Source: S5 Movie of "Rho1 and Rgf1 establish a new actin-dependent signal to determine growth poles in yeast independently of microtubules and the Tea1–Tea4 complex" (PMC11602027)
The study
The authors use fission yeast (Schizosaccharomyces pombe), rod-shaped cells that normally grow only at their ends, to ask how a cell selects its growth sites. They study Rgf1, a protein that activates the GTPase Rho1, together with the actin cytoskeleton and the cell-end marker Tea1, which microtubules deliver to the cell tips.

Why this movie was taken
It follows cells recovering from osmotic stress. The cells are tea1Δ (they lack Tea1). They were treated with 0.6 M KCl for 1 h, then washed and allowed to grow without stress while being filmed. A companion movie shows wild-type cells under the same treatment. Green is Rgf1-GFP; red is LifeAct-mCherry, which labels actin. Single panel; each frame is a maximum-intensity projection of 4 planes 0.6 µm apart. One frame every 3 min for 66 min (23 frames); the delay between the wash and the first frame is not stated. No clock is visible in the first and last frames. Scale bar 2 µm.

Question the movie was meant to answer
Where are Rgf1 and actin found in tea1Δ cells during recovery from the stress, and how does this relate to where the cells grow?

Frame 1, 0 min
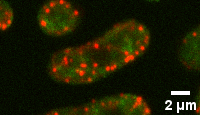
A fission yeast cell grows by adding membrane and wall at its ends. There, Rgf1 switches on Rho1, which stimulates glucan synthesis; actin cables guide secretory vesicles, and actin patches carry out the endocytosis that accompanies secretion. Microtubules normally deliver Tea1 to the tips, marking them as places to grow. Osmotic stress is known to disperse this machinery, so recovery forces the cell to choose its growth sites again. Without Tea1, the movie asks whether Rgf1 and actin return to the old ends or gather elsewhere, and whether growth follows them.

At the start, the central cell appears depolarized. LifeAct labels discrete spots, most likely endocytic patches, scattered around the cortex and along the sides rather than confined to the ends. Rgf1-GFP is weak and diffuse in the cytoplasm, with no clear cap at either tip, so no growth site is evident yet. Several patches cluster along one flank, but with no matching Rgf1 enrichment this could be chance or an early bias. The cell below differs: its actin is concentrated near its one visible end, so either dispersal was incomplete or actin had already begun to repolarize there before filming. No growth can be judged from a single frame.

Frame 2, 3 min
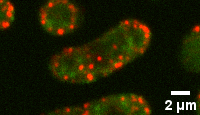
The central cell has begun assembling actin patches preferentially at one of its ends. An almost continuous arc of LifeAct-labelled patches now lines that tip, where only a few separate patches sat at 0 min, while the opposite end still carries scattered ones. In growing fission yeast an endocytic patch lasts well under a minute, so these are probably new patches rather than old ones that moved: the cell has changed where it starts endocytosis. The cluster on the flank near this end has largely gone, although a smaller one persists closer to mid-cell, so the side bias has weakened without disappearing.

Rgf1-GFP remains diffuse in the cytoplasm, with no cap beneath the actin arc, and the tip has not visibly extended. Actin may be exploring this end before Rgf1 is stably recruited, or Rgf1 there may be too faint to detect. With one interval, the arc could still be transient; the lower cell's tip cluster has already loosened.

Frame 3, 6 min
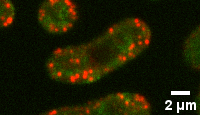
The central cell has not committed to the tip that gathered actin at 3 min. Its near-continuous arc of endocytic patches has broken into separate spots, some now along the adjoining flank, so the earlier arc looks like a transient fluctuation rather than the start of stable repolarization. A tighter group of about six patches now occupies the same flank in the opposite half of the cell, roughly 3-4 µm back from that tip, where only a few sat before.

A faint Rgf1-GFP spot lies at the cortex next to this group, on its mid-cell side. It could be the first local recruitment of Rgf1, but it is barely above the cytoplasmic signal and needs to persist to count. Patches probably start wherever polarity activity briefly rises, and without Tea1 little may hold that activity at a tip. The lower cell's tip patches have regrouped, so its end keeps a bias. Neither cell shows clear growth yet.

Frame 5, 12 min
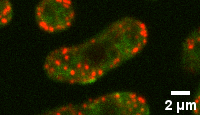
The central cell has now recruited Rgf1 to its flank, nearly 5 µm from the nearer tip. The faint spot seen at 6 min has persisted: it brightened at 9 min directly beneath a compact cluster of actin patches, and by 12 min it is a cortical crescent about 1.5 µm long and nearly three times as bright as the cytoplasm. This supports real recruitment rather than noise.

Actin behaves differently. The patches packed against the Rgf1 site at 9 min have thinned to a few by 12 min, while patches line the opposite tip again with no visible Rgf1 cap. Patches turn over quickly, so their clusters come and go, whereas Rgf1 has stayed in one place. The flank probably holds a polarity zone that reinforces itself, able to form there because Tea1 is not biasing the choice toward the ends. Rgf1 should activate Rho1 at this site, but the flank does not clearly bulge yet.

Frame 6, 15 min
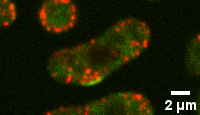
The central cell is consolidating its polarity zone on the flank, where Rgf1 and actin now coincide. The Rgf1-GFP crescent has brightened and lengthened to roughly 2 µm without leaving its site, and about eight endocytic patches are packed against its inner side. The nearer tip has meanwhile lost most of its patches. The thinning of actin here at 12 min was therefore a fluctuation around a site that Rgf1 kept marked.

Patches are too short-lived to have persisted from one frame to the next, so the cell is probably starting endocytosis here repeatedly, perhaps alongside local vesicle delivery. Rgf1 and actin may reinforce each other, but their coincidence doesn't show which sustains which.

The far tip still carries patches, now more spread out and without an Rgf1 cap, so actin is not yet fully committed to the flank. Outward growth there isn't convincing: any bulge is too slight to separate from the cell's existing curve.

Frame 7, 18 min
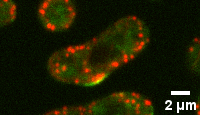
The central cell is concentrating endocytosis more tightly onto its flank polarity zone. The separate patches around the Rgf1-GFP crescent at 15 min have given way to a dense LifeAct band, pressed against the cortex and partly overlapping Rgf1. The zone has also spread toward mid-cell, with Rgf1 and actin both brightest on that leading side. Its components probably exchange continually, so the zone can creep along the membrane while remaining one site.

Elsewhere actin still fluctuates: a row of about six patches has appeared on the opposite flank, and others line the side leading to the far tip, all without an Rgf1 crescent. Faint LifeAct strands, probably cables, cross the cell from that opposite flank toward the zone. Neither end has gained an Rgf1 cap. Sustained Rgf1 therefore continues to distinguish the flank site from transient actin clusters, although this doesn't show that Rgf1 chose it.

The flank beneath the zone has begun to move outward. It lies about 0.4 µm beyond its 9-min position, while the neighbouring flank toward mid-cell has stayed put, so this is probably the start of outgrowth driven by local secretion and Rho1-dependent wall synthesis rather than a shift of the whole cell.

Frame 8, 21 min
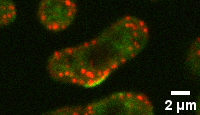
The central cell is lengthening its polarity zone on the flank while endocytosis around it is rearranged. The dense LifeAct band of 18 min has opened into separate patches, some at both ends of the Rgf1-GFP crescent and others just inside it, which probably sit on cortex above or below because this is a projection. Even so, nearly half of the cell's patch signal now lies at the site, up from about a third. The crescent has grown to about 3 µm, and Rgf1 keeps the ground it gained toward mid-cell although actin no longer favours that side, so the creep of the zone belongs to Rgf1 and not only to patch turnover.

The row on the opposite flank has thinned without recruiting Rgf1. The far tip and its sides still carry around ten patches, so endocytosis there continues without a visible Rgf1 cap, and actin alone doesn't identify the Rgf1-marked site.

The flank beneath the crescent is now rounder and lies about 0.5 µm beyond its 9-min position, with the adjoining flank unmoved. Slow outgrowth has therefore followed Rgf1 recruitment within roughly 6-9 min, at about 0.04 µm per min, slow enough to be easily missed from one frame to the next.

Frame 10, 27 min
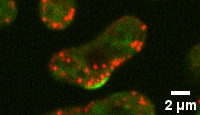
The central cell keeps growing from its flank. The cortex carrying the Rgf1-GFP crescent sits about 0.2 µm further out than at 21 min and 0.7 µm beyond its 9-min position while neither end has advanced, and a shoulder is forming where the zone meets the straighter flank toward mid-cell. Rgf1 has covered the moving cortex throughout. Its recruitment at 6-9 min came shortly before the first measurable outgrowth at 15-18 min, as expected if Rho1-driven wall synthesis builds up there.

Endocytosis surged at the zone at 24 min, when patches fused into a dense LifeAct band, then relaxed by 27 min into a row just inside the crescent; the site's share of the patch signal fell from about half to a third. The opposite flank has lost its patches. The far tip thinned to a few, and its remaining patches now cluster mainly to one side, still without Rgf1. Competition for shared polarity or actin components could explain this, but patch numbers fluctuate. A faint LifeAct strand running from the nearer end toward the zone may be a cable that could deliver vesicles.

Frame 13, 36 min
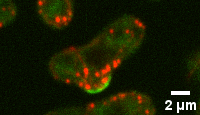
The central cell is now clearly growing from its flank. The Rgf1-marked cortex has advanced roughly another 0.4 µm into a rounded dome, with a sharp notch where it meets the old flank toward mid-cell, while neither original end has extended. The Rgf1-GFP crescent has stretched to about 3.5 µm, covering the dome and its mid-cell side, so Rgf1 stays on the expanding membrane, where it probably keeps Rho1 supporting wall synthesis as the surface is remodelled. The old body is also bending: the far half has swung several degrees away from the dome relative to the near half, probably because wall is being added on one flank only, though a tilt of the cell could contribute.

Endocytosis has shifted decisively to this site. Patches packed the zone at 30 and 33 min, raising its share of the cell's patch signal from a third to about two thirds, then by 36 min sat mainly toward its margins and along the neighbouring flank, still with over half the signal. Rgf1 persisted through these rearrangements. LifeAct strands swept into the zone from the body at 30 min, and at 36 min one runs from the opposite flank toward the dome, probably cables supplying vesicles. The nearer end has lost most of its patches; the far tip's have thinned, then partly returned, without an Rgf1 cap.

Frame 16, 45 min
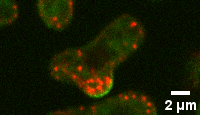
The central cell has turned its flank dome into a young branch. The Rgf1-covered apex advanced roughly another 0.5 µm in 9 min, about the same pace as before, and the side toward mid-cell now forms a short straight wall. Neither original end extended, so net growth remains confined to the ectopic site. The branch tip has grown to within a few tenths of a micrometre of the lower neighbour.

Endocytosis stays committed to this site. Patches filled the dome at 39 min, packed it by 42 min and remained dense at 45 min, holding about two thirds of the cell's patch signal, as they first did at 30-33 min, while the row on the adjoining flank disappeared. The far tip keeps only a few patches and the nearer end gained some only briefly, both without Rgf1. Many dome patches lie just behind the Rgf1-GFP crescent, resembling a normal growing tip, where endocytosis typically surrounds the secretion zone; projection limits that comparison. LifeAct strands reaching the branch, one from the nearer end, are probably cables carrying vesicles. Rgf1 occupied this site before actin settled there, although this timing alone cannot prove that Rgf1 recruits it.

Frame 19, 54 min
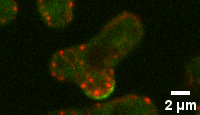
The central cell keeps extending its branch while Rgf1 settles more evenly across the apex. The Rgf1-GFP crescent retreats from the older part of the mid-cell side wall as the apex moves on and reaches a little further round the nearer end's side, making a cap centred on the rounded tip. Rgf1 thus tracks the advancing membrane and probably keeps Rho1-dependent wall synthesis there as the wall behind matures. The branch gains about 0.3-0.4 µm, close to its earlier pace, and its tip now meets the lower neighbour.

Endocytosis becomes sparser without leaving the branch. Dome patches loosen at 48 min, gather at 51 min toward the mid-cell side and neck, then thin to a handful by 54 min. Patches decline over the whole cell at the same time, so the branch still holds about 70% of the patch signal: the cell is making fewer patches rather than moving them elsewhere. A long LifeAct strand now runs from the opposite flank near the nearer end into the branch, probably a cable supplying vesicles despite the sparse patches.

The far tip has lost its patches, while the nearer end has regained several. Neither acquires Rgf1 or clearly extends, so Rgf1 remains the steadier correlate of growth.

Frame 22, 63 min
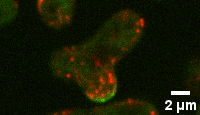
The central cell keeps growing through its branch with Rgf1 capping the tip. The apex advances roughly another 0.3-0.4 µm relative to the cell body. Rgf1-GFP reaches up the mid-cell side at 57 and 60 min and is brightest at the very apex at 63 min, but it still extends along a similar length of the rim, so a lasting restriction of Rgf1 to the end is not established. The cap keeps Rho1 activation where new wall is probably being laid down.

The branch now seems to push on its neighbour. The lower cell, which held its position until the tip reached it at about 48 min, has moved back by roughly 0.7 µm, and the central cell has shifted slightly the other way. Turgor-driven extension against an obstacle would produce this, although contact force is not measured.

Endocytosis rebounds from the low at 54 min: patches crowd the branch at 57 and 60 min, then become smaller and sparser by 63 min, remaining behind the cap and along the mid-cell wall. Most of the cell's patches stay in the branch throughout. LifeAct strands, probably cables, keep entering the branch by changing routes.

Several patches gather beside the far tip by 63 min, again without Rgf1 or convincing extension. Without Tea1, the old ends can still attract endocytosis, but the flank has kept the Rgf1 zone.

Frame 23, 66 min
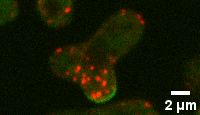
The central cell ends the movie still polarized toward its branch, with an Rgf1 cap that is as long as at 57-63 min and more evenly bright. Rgf1-GFP reaches part-way up the mid-cell side and also the opposite shoulder, while the extra brightness seen at the apex at 63 min has gone. The apex barely advances, too little to measure over 3 min, and the lower neighbour remains pushed back from where it lay before the branch reached it.

Endocytosis is redistributed within the branch: the patches along the mid-cell wall give way to larger, brighter ones through the branch and its neck toward the nearer end, plus a pair just behind the cap. The far tip keeps a few patches, the nearer end fewer, both without Rgf1.

Over the hour, actin visited several sites before most of it committed to the flank at about 30 min, whereas Rgf1 settled there by 9-12 min, just before outgrowth, and stayed with it. The branch has gained about 2.5 µm and neither old end has grown. This fits Rgf1 stabilizing a growth zone that Tea1 would normally help direct to an end, though one cell followed by imaging cannot establish cause.

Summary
Fission yeast grow where secretion and wall synthesis are focused. Rgf1 activates Rho1, which promotes glucan synthesis; actin cables guide vesicles, and actin patches carry out endocytosis. Tea1 normally marks the ends for this machinery.

In the central tea1Δ cell, recovery began with scattered patches and diffuse Rgf1 (0 min). Patches gathered briefly at one end (3 min) without Rgf1. A faint Rgf1 spot at the flank (6 min) became a crescent by 9-12 min, about 2 µm long at 15 min and 3 µm at 21 min. The flank began moving outward by 15-18 min, clearly bulged by 36 min and was a young branch by 45 min. It had extended about 2.5 µm by 66 min, near 0.045 µm per min, with Rgf1 still capping its apex. The old body bent by roughly 10° as the far half swung away from the branch.

The site held about an eighth of the cell's patch signal at first, a third to half at 15-27 min, and mostly about two thirds or more from 30 min. Patches there peaked around 24, 30-33, 39-45 and 57-60 min. The later lows (48, 54, 63 min) were falls in patches across the whole cell rather than departures from the branch. The zone probably reinforced itself, with Rgf1 following the expanding membrane.

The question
In the central cell, Rgf1 accumulates at one site on the flank, not at an old end, and that site grows. Its crescent (9-12 min) shortly precedes measurable outgrowth (15-18 min) and then caps the branch (45-66 min). Actin is initially dispersed, visits several sites, and commits mainly to the Rgf1 site by about 30 min, while a few patches keep visiting both ends without an Rgf1 cap or clear extension there. In the companion wild-type movie, Rgf1 instead builds caps at both ends of the cell.

The movie clearly answers where Rgf1 and growth coincide in this cell, but only partly answers the general question. Only one cell is followed well; the lower neighbour shows at most a faint Rgf1 arc at an end partly out of view. Neither marker was removed, so the movie cannot show that Rgf1 chooses or stabilizes the site.

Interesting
First, Rgf1 led and most actin followed. Rgf1 was fixed on the flank by 9-12 min and outgrowth was measurable 6-9 min later, yet the majority of patches settled there only at about 30 min. Outgrowth may start on modest secretion before endocytosis scales up with it. I am fairly confident of the order, but not the exact delays. Faster imaging with Rho-activity, exocyst and glucan-synthase markers could separate these steps.

Second, patch numbers repeatedly rose and fell while Rgf1 stayed. Patch production may vary across the cell around a stable zone, or 3-min sampling and projection may mimic pulses. I am confident of the fluctuation, not of any rhythm. Rgf1 at the poles is reported to depend on actin (PMC8228308), so a stable Rgf1 cap need not mean independence from actin; cables or a low level of patches may suffice. Imaging full stacks every few seconds and acutely depolymerizing actin in branching cells would test this.

Third, the branch probably pushed its neighbour. The lower cell kept its position until the branch tip reached it at about 48 min, then moved back by nearly 1 µm while the central cell shifted slightly the other way and other neighbours did not follow. Turgor-driven growth against an obstacle fits this timing, though the lower cell's own movement could contribute. Confidence is moderate. Brightfield imaging with fixed fiducials and isolated branching cells would test this.

